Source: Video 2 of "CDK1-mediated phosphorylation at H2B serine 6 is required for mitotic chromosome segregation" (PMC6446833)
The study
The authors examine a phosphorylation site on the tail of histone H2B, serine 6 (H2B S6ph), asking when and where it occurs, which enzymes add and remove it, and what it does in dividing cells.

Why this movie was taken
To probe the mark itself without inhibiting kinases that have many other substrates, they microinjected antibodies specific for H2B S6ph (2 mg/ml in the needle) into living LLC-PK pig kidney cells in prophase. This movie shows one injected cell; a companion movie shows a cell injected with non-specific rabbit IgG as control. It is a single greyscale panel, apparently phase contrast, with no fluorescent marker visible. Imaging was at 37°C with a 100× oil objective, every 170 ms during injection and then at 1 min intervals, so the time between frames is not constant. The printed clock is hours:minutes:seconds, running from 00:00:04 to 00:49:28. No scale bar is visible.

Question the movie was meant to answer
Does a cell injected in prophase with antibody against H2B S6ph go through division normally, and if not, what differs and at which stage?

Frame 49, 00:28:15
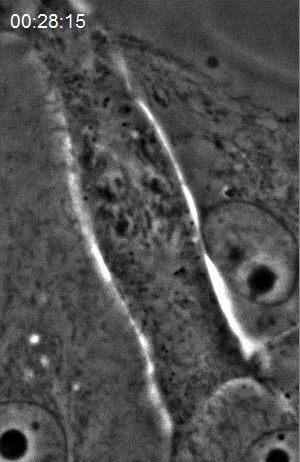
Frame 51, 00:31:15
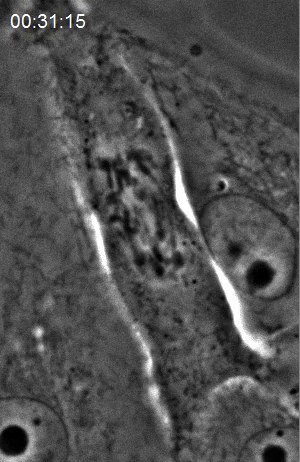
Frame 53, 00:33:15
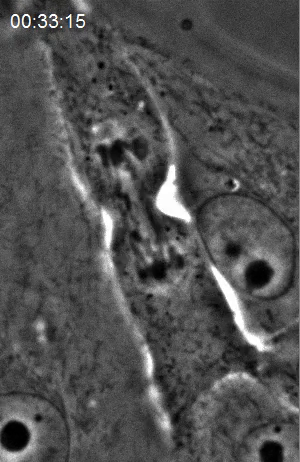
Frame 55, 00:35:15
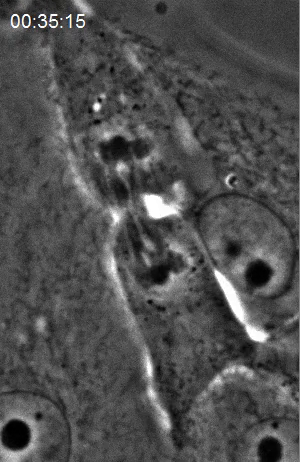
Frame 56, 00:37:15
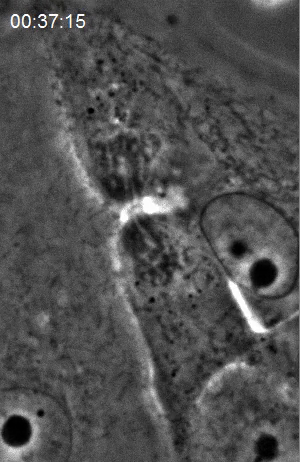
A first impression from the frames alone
Chromatin-like strands stay in the midzone and the furrow closes on them without pausing. Frames show a single plate at 26:15, disordered clumps and axial streaks at 28:15, two ragged sets with rods and strands between them at 31:15 to 33:15, and strips running into the neck at 35:15 as both borders draw in. My notes record a clear midzone in the IgG-injected cell at the same delay. This is the main departure from normal division and agrees with the study's aim. It is inference that the strands are DNA and that the H2B S6ph antibody caused them. Furrow timing close to the control suggests that ring assembly here did not wait for chromatid clearance.

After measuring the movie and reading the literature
Cell pinches shut on chromosomes not yet separated
In one pig kidney cell injected with an antibody against a chromosome mark, strands that look like chromosomes still joined the two halves when the cell pinched in two at about the normal time, as the authors themselves reported.

The tests that would settle the identity and cause of the strands, a DNA label, a blocked antibody and a phospho-site mutant, cannot be run on these movies. What follows is seen in one antibody-injected cell and absent from one IgG-injected cell.

In the injected cell the metaphase plate breaks into disordered clumps at 27:15-28:15. From 29:15 to 35:15 dark rods and lines join the two chromatid sets. I measured what share of the midzone was darker than the cell's polar cytoplasm. It was 0.31-0.52 at 31:15-34:15, against 0.04-0.07 in that cytoplasm and 0.54-0.70 in the sets; the IgG cell scored 0.00-0.13 before its neck closed. When the hand-picked end points were jittered, injected frames 51-54 stayed at or above 0.22 and IgG frames 48-53 at or below 0.17. The earliest and latest frames of both cells overlapped, and the IgG cell rose to 0.26-0.37 as its neck closed. The strand claim therefore rests on the middle frames and on inspection. The sets also ended closer together, about 130 px against 230 px. The strands were not mainly on the side away from the neighbour's nucleus.

The furrow narrowed in each frame from 31:15 to 35:15 and was shut or nearly shut at 37:15, with 36:15 missing. Indentation came 4-5 minutes and a narrow neck about 9-10 minutes after the plate split in both cells. Automated widths failed on the injected cell, so these are eye readings.

That the rods are chromatin is inferred from their thickness, darkness and continuity with the sets. The dark fans beside the neck after 37:15 may partly be microtubules or squeezed cytoplasm. Whether the antibody acts by blocking the mark or by its bulk is open.

The source paper reports the finding: the furrow 'started at the usual time, but before complete chromatid separation', and chromosomes 'formed bridges or were trapped'. This cell appears in Fig. 8A, in the series of Fig. S4D and as P2-Medium in Fig. S4C, and the video legend names the CUT phenotype. Six injected cells are graded, two of them with bridges as here. The two mildest moved at about control speed, and the speed test compares time points rather than cells, so the strength of the effect varies. That chromatin bridges delay abscission, a later step, is established (PMC8699595). The observation is real, the reading is reasonable, and only the measurements are additional.

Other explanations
1. Midzone microtubule bundles or organelles without DNA. For: dark fans flank the neck after 37:15, and the IgG cell shows fainter dark lines toward its neck, with the same measure at 0.26-0.37 in frames 54-55. Against: at 31:15-34:15 the rods are as thick and nearly as dark as chromosomes and the IgG midzone is blank at a comparable stage. Likely for part of the late fan; about 0.1 as the whole explanation.
2. Cell shape: a narrow, hemmed-in cell keeps the sets close. For: the cell is visibly narrow and separation smaller. Against: at matched separation the IgG midzone is clear (0.02 against 0.35-0.49; but the IgG frame 47 value is sensitive to picking). About 0.05 alone.
3. Injection damage or chance missegregation. For: one cell here. Against: the authors report IgG (8) and PBS (5) cells as normal. About 0.1.
4. Bulk or cross-linking by bivalent antibody rather than loss of the mark's function. For: no Fab control in the passages read. Against: other phospho-histone antibodies are said to act differently and SET-deficient RPE-1 cells to look similar. Accepts the observation and concerns mechanism only; cannot be separated here.

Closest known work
Nearest: PMC6446833 (opened; source paper): same cell, same strands, same furrow-timing statement. Left as new: only my midzone and furrow numbers, one cell per condition. PMC8699595 (opened at passages on furrow; review of the abscission checkpoint): cells with lagging chromatin or bridges delay abscission and stabilise the canal between daughters; same general logic that pinching can precede chromatin clearance, no H2B S6ph. PMC5192180 and PMC4855533 (abstract openings only): trapped DNA engages Aurora B-dependent abscission control. PMC11830093 (opened by word search, no match for furrow or cytokinesis; otherwise abstract only): SRBD1 loss gives bridges and anaphase failure. Krishnan et al. 2017 on SET-deficient RPE-1 cells is known here only through the source paper.

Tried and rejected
Two automated furrow-width measurements failed on the injected cell because bright specks lay between the borders; usable only for IgG frames 49-53. The midzone index for frames 56 and 58 was dropped because the sets decondense and the neck enters the window. Sidedness was tested and rejected. Jitter and threshold tests showed the index is unreliable in injected frames 50 and 55 and IgG frames 46, 47, 54 and 55, so the claim rests on injected 51-54 against IgG 48-53 and on inspection. Video 1 frames 70-139 were dropped as a freeze.

